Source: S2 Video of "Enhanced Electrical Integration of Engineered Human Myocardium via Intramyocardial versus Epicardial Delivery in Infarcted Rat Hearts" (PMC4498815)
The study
The authors make heart muscle cells from human embryonic stem cells (H7 or RUES2 lines) carrying the calcium sensor GCaMP3. They deliver them to injured rat hearts as dispersed cells, small injectable micro-tissue particles or larger patches, and compare engraftment and electrical integration with the host.

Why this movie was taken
It is part of the in vitro description of the particles before implantation. About 1000 cells per microwell self-assemble, without scaffold, in PDMS molds; each microwell is 400 µm x 400 µm. Bright-field is shown first, then GCaMP3 fluorescence (green, brighter when calcium rises), at low (4x objective) and higher (10x objective) magnification; the exact order of magnifications is not stated. The views follow one another, so changes of view are edits. The line used here, particle age, any pacing and the frame interval are not stated. No clock or scale bar is visible in the first and last frames; the microwell width can serve as scale.

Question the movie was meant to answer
Do the particles move in their wells, and does their calcium signal change over time, and how does this compare between particles?

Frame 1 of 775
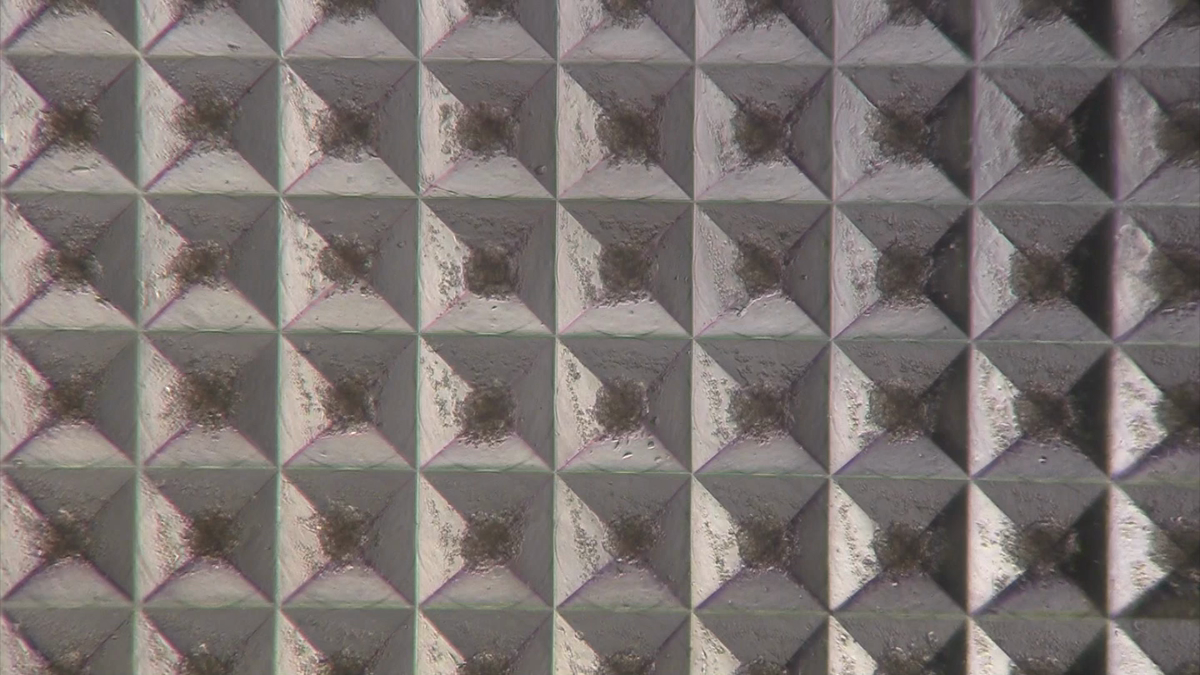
Human cardiomyocytes derived from embryonic stem cells are assembling here into scaffold-free micro-tissues, with about 1000 cells sharing each microwell. The sloping walls funnel settling cells to the bottom, where, as in other cardiac spheroids, cadherin contacts probably hold them together and actomyosin tension compacts them, while gap junctions can couple them electrically.

In such cells, an action potential opens L-type calcium channels, and calcium entry, amplified to some degree by release from the sarcoplasmic reticulum, activates the myofilaments. Pumps and exchangers then clear the calcium and the cell relaxes. Immature cardiomyocytes often fire without pacing. GCaMP3 brightens as cytosolic calcium rises, so the movie can test whether each particle contracts, whether its calcium cycles, and whether separate particles keep their own rhythms, since the walls between wells should block direct cell contact.

At this moment every well in full view holds one dense central aggregate, roughly 150–200 µm across against the 400 µm well, dark because many cell layers scatter light. The aggregates have ragged edges, and granular material, probably loose cells or cell debris, remains on the slopes, so compaction looks incomplete. A single bright-field frame cannot show beating, and calcium is not yet being reported.

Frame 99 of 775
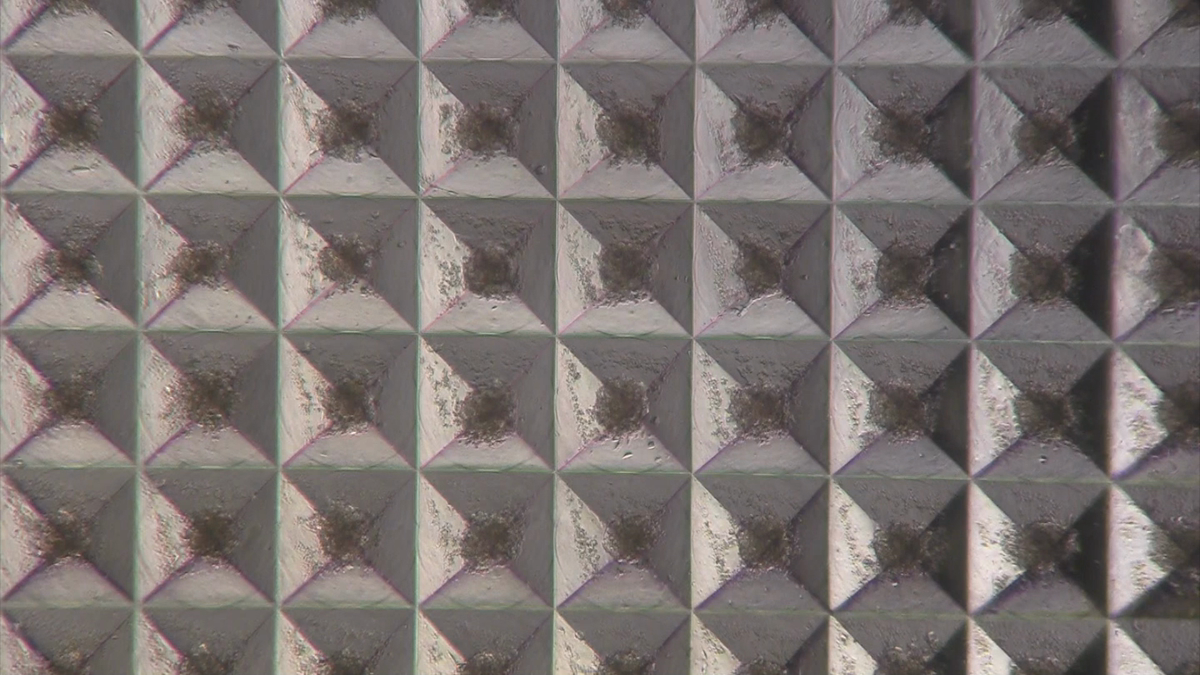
The micro-tissues beat. In 29 of the 32 wells in full view, the aggregate's surface shifts and recoils at least once in this stretch, while the rigid walls beside it stay still. Each event lasts roughly 15–25 frames, as expected when an action potential raises calcium, the myofilaments shorten and the cells then relax. The movement is subtle: the texture of the tissue stirs, but no outline is visibly drawn in, probably because immature cardiomyocytes with sparse, poorly aligned myofibrils pull in different directions and partly cancel out.

Neighbours move at different moments, so no common beat sweeps the array. Most particles contract once here; a few contract twice, about 64–78 frames apart. This slow, scattered activity fits separate spontaneous pacing in each well, although no frame interval is given to turn it into a rate.

Otherwise the tissues hold their place. Neither the ragged margins nor the granular material on the slopes is progressively gathered in, so compaction, which in other cardiac spheroids takes hours to days, makes no visible progress.

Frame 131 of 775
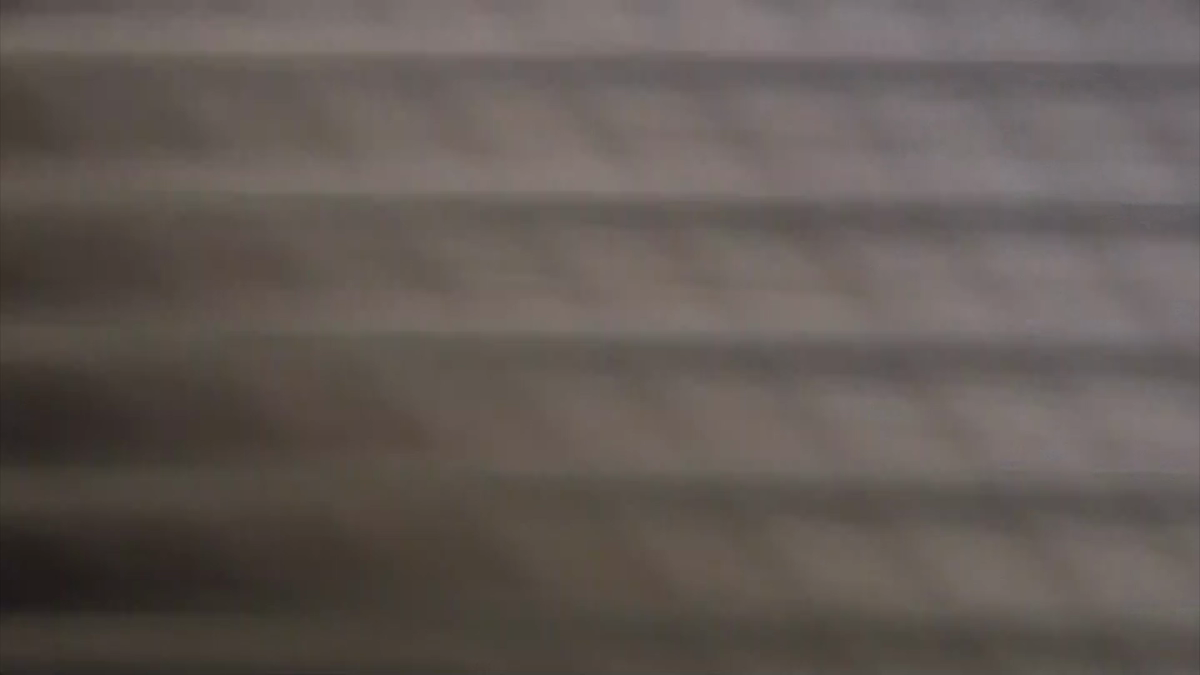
The micro-tissues go on beating out of step until the recording is interrupted. The three fully visible particles that had not reached a peak by frame 99, all in the top full row, contract between about 101 and 109. Several others, mostly in the lower rows, contract for a second time near 115–119, about 76 frames after their first beat in one case and about 110 in others. Particles made alike therefore differ in rhythm as well as phase, perhaps because they contain different numbers of fast-pacing cells. The movements stay small and recoil to the same resting shape, so no particle travels in its well.

From about frame 121 tissue and walls shift together, and the field then smears in one direction and darkens. This is not contraction, because a beat moves tissue against its well; the stage or objective has probably been moved. The last frames therefore say nothing about activity.

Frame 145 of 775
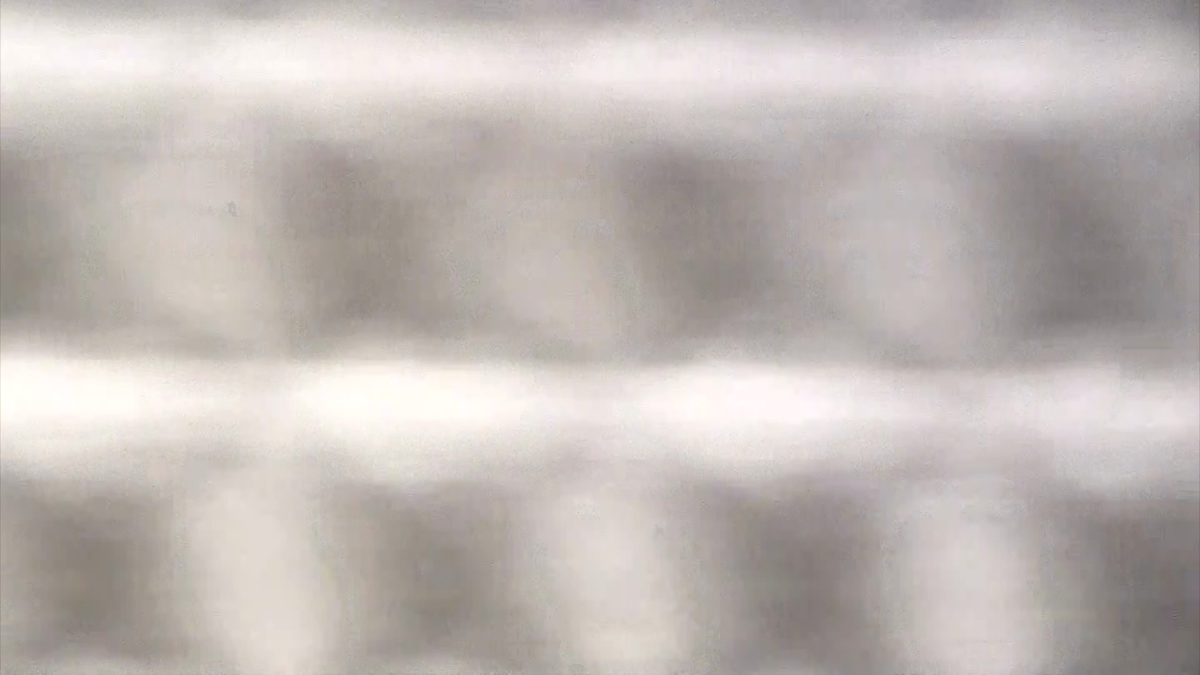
The cardiomyocyte micro-tissues cannot be read for activity in this interval. The light drops, a curved field edge sweeps through, and the wells return blurred and about 2.5 times larger, which fits a switch from the 4x to the 10x objective. The shifting dark patches and bright bands are therefore not tissue movement, and the brightening is transmitted light, not GCaMP3 reporting calcium. The smear just before was probably the start of this lens change.

Because the change was filmed as it happened, it supports real-time recording, and the wells now in view probably belong to the same array. That matters for contraction: the beats seen at low magnification only stirred the tissue's texture, and the larger image should show which parts of a particle move and how far once focus returns.

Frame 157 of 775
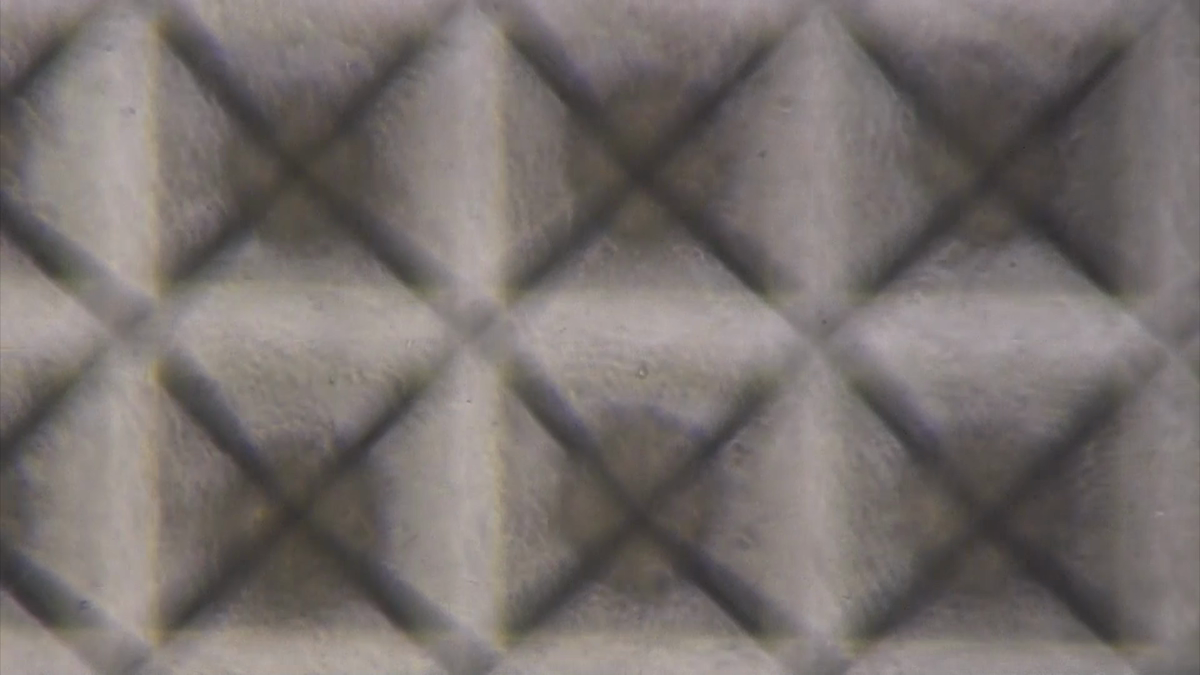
The micro-tissues return to view at higher magnification with their organisation intact: each well again holds one dense aggregate, seated where the sloping walls converge. The clearest, in the lower middle well, is roughly 170–200 µm across, as far as the soft focus allows. If a cardiomyocyte occupies a few picolitres, 1000 packed cells would form a sphere of about that size, so most of the seeded cells have probably joined. It would also put the core some 85–100 µm from the surface, near the distance over which oxygen typically supplies dense tissue.

Beating cannot be followed here. The light is still dimming and the focus still changing across tissue and mold alike, and these changes are far larger than the slight surface movement of a beat.

The slopes now show fine relief, so some of the granularity I attributed to loose cells or debris may be mold texture.

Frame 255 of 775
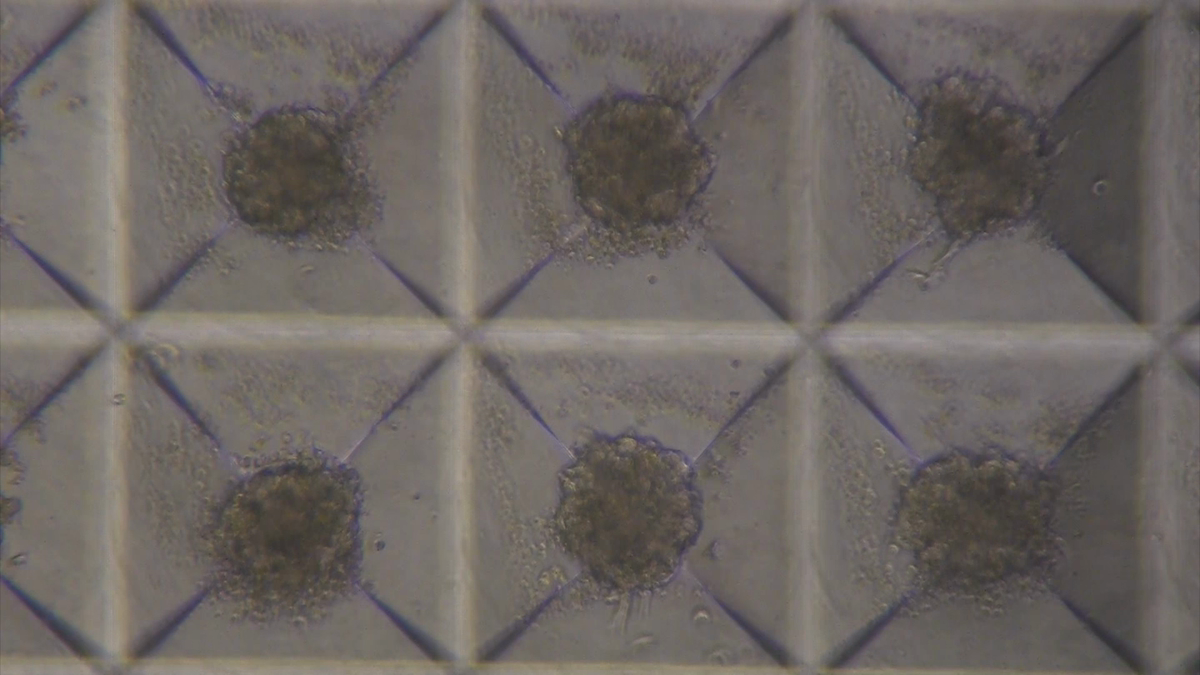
The micro-tissues come into focus as cohesive aggregates, and they contract. Once the view settles, the lower middle particle stirs first, near frame 237, and the upper left and lower right ones follow almost together near 250, while the other three stay still and the walls do not move. Local tissue shifts by about half a micrometre, and by up to 1–2 µm in the lower right particle, then recoils. Parts move sideways rather than the whole outline drawing in, as expected if poorly aligned cells pull against one another in a tissue without fixed anchors.

Rounded lobes, probably single cells or small clusters, stud the margins, so adhesion and cortical tension have gathered most cells without smoothing every surface. The lower middle particle is nearly round, whereas the upper right one is elongated and irregular, so compaction differs between wells given the same nominal cell number. The clearly bounded particles measure about 160–185 µm.

The slope granules resolve as discrete rounded bodies, which favours unincorporated or dying cells over the mold texture I suggested. Some cell loss is common after dissociation.

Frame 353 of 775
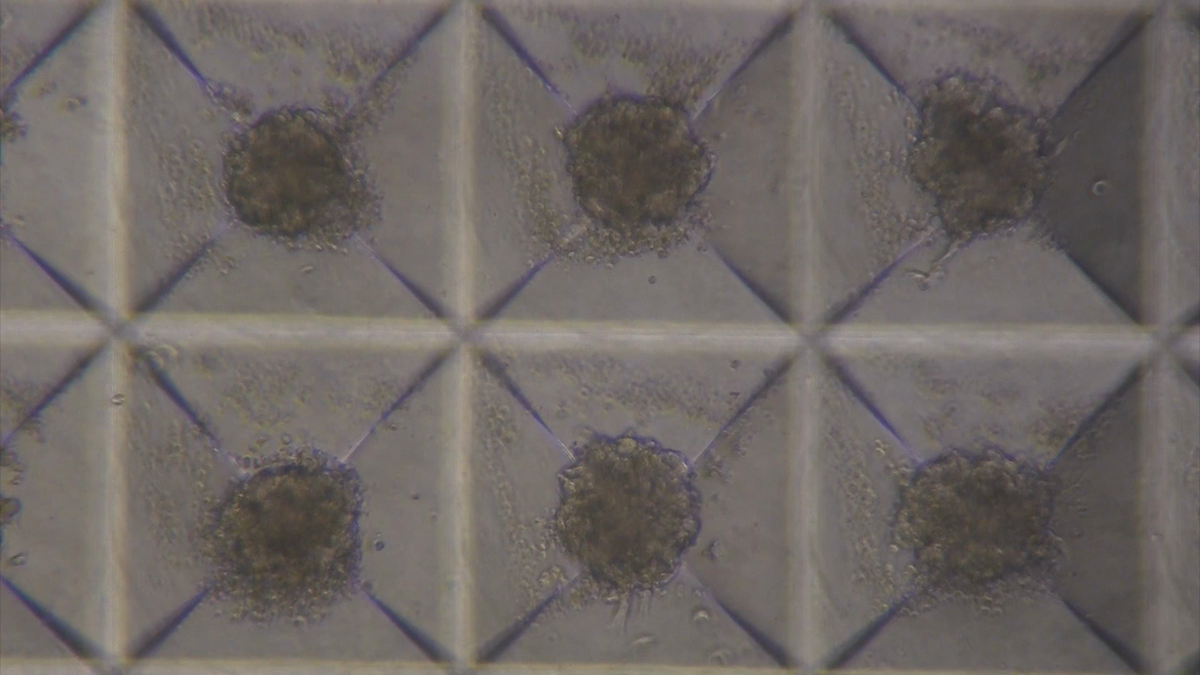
The micro-tissues beat one after another, each on its own schedule. The upper middle particle contracts near frame 263, the lower left near 272, the upper right near 291, the lower middle near 314, the upper left near 326 and the upper middle again near 338; the lower right rests until the end. Each event builds over about 6–12 frames and relaxes over a similar or longer time, while the walls stay still. The same parts of a particle move the same way in successive beats, so these are stereotyped contractions and not flicker.

The displacement is small, mostly 0.2–0.5 µm in the tissue, so the outline barely changes. This fits immature, disordered myofibrils whose force is largely spent as internal strain.

The upper left, upper middle and lower middle particles each repeat after about 75–77 frames, or roughly 2.5 s if the movie runs at an ordinary video rate, whereas the lower right has paused for about 100. Similar rhythms at different phases, without any spread from neighbour to neighbour, point to independent pacemaking cells in each particle. The loose bodies are neither recruited nor shed.

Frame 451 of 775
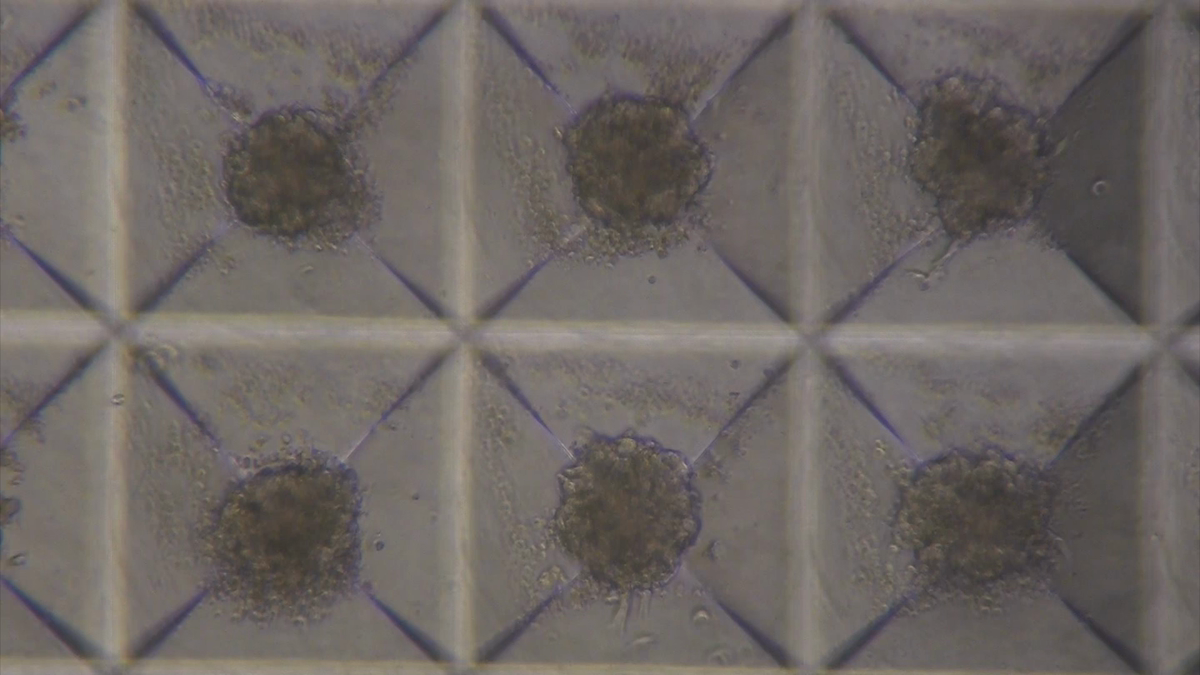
The micro-tissues keep contracting, and their rhythms prove uneven. The lower right particle beats near frame 361, 110 frames after its last beat, and again near 433, only 72 later. The lower left beats near 382, also after 110, and starts another contraction near 447. The upper right beats near 405, after 114. Between these long gaps the upper left and upper middle hold close to 76 frames, and the lower middle lengthens from 77 to about 88. A rhythm that changes from beat to beat suggests spontaneous pacing by immature cells and not an external stimulus.

Four particles, the lower middle, upper left, upper right and upper middle, start within about 12 frames of one another near 393–405, while the two others do not join. The lower middle had led the upper left by about 12 frames in two earlier beats but now fires with it, so their rhythms are sliding past each other and the overlap is probably chance.

Each beat shifts local tissue by about half a micrometre, more in the lower right, and recoils; no particle rolls, drifts or settles into a sustained contraction.

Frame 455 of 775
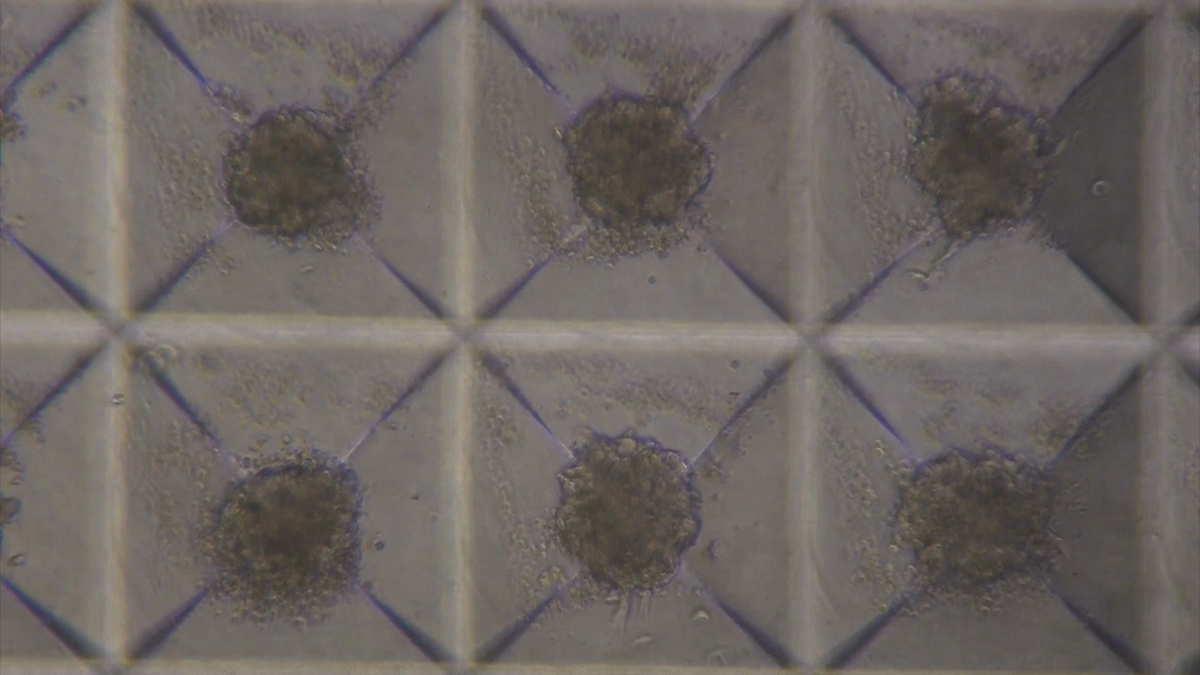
The lower left and upper middle micro-tissues are contracting across these four frames. The lower left one is already well into a beat that began near 447, about 74 frames after its previous onset, and its texture keeps moving away from its resting position. The upper middle one starts to move from about 451, only about 46 frames after its last onset, against 72–76 before. That early beat could be a premature discharge of one pacemaking group or a brief change in rate; one short interval cannot separate these.

The other four particles show no clear beat yet. A slight dimming at the last frame affects mold and tissue alike and gives them a small apparent change, so it should not be read as contraction.

If the movie plays near ordinary video rates, about 0.15 s passes here, roughly the time over which these tissues build up a contraction. The two particles overlap without starting together, which again fits separate pacing.

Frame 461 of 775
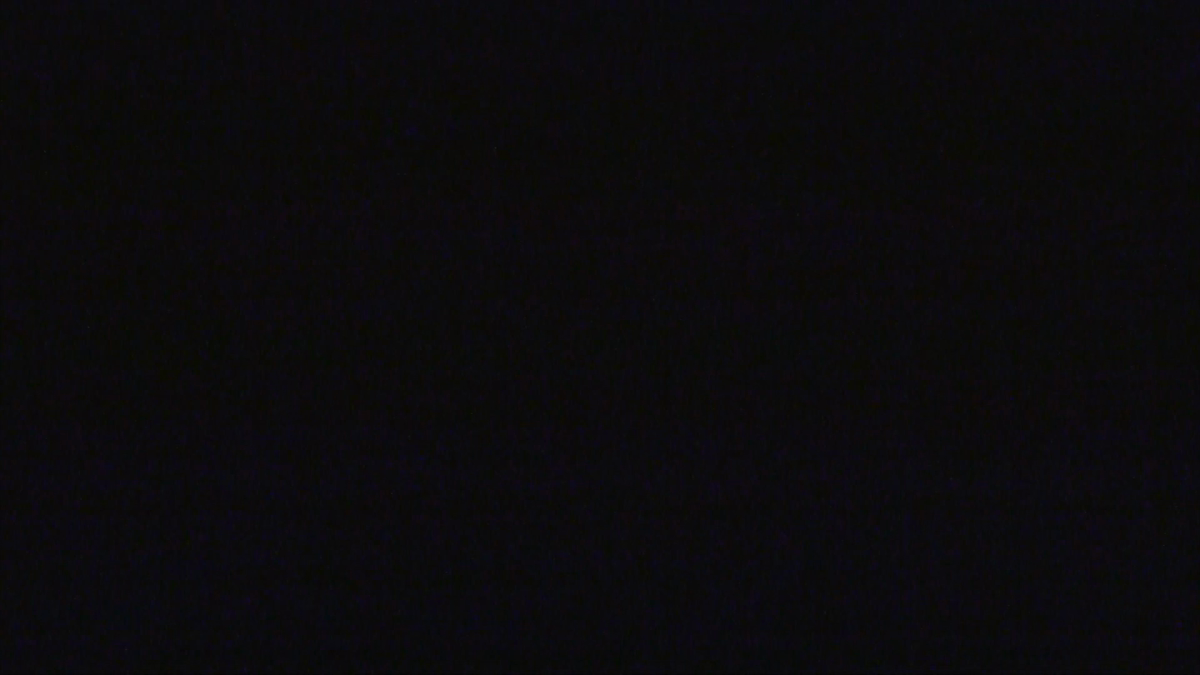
The micro-tissues give no readable signal at this point: the bright-field view ends between one frame and the next, and the field that follows holds only camera noise, with no particle or well outline even when brightened. A loss of light this abrupt across tissue and mold alike is an edit or a lamp change, probably leading into the GCaMP3 section, and not a cellular response.

The darkness should not be read as quiescent cardiomyocytes: two of the six particles were contracting when the light went. GCaMP3 is dim at resting calcium, so tissues between transients could fall below the camera's detection limit, but the excitation light may simply not be on yet. The bright-field stretch therefore closes with small, out-of-step contractions established in all six particles, and what remains to be tested is whether calcium cycles with the same durations and intervals.

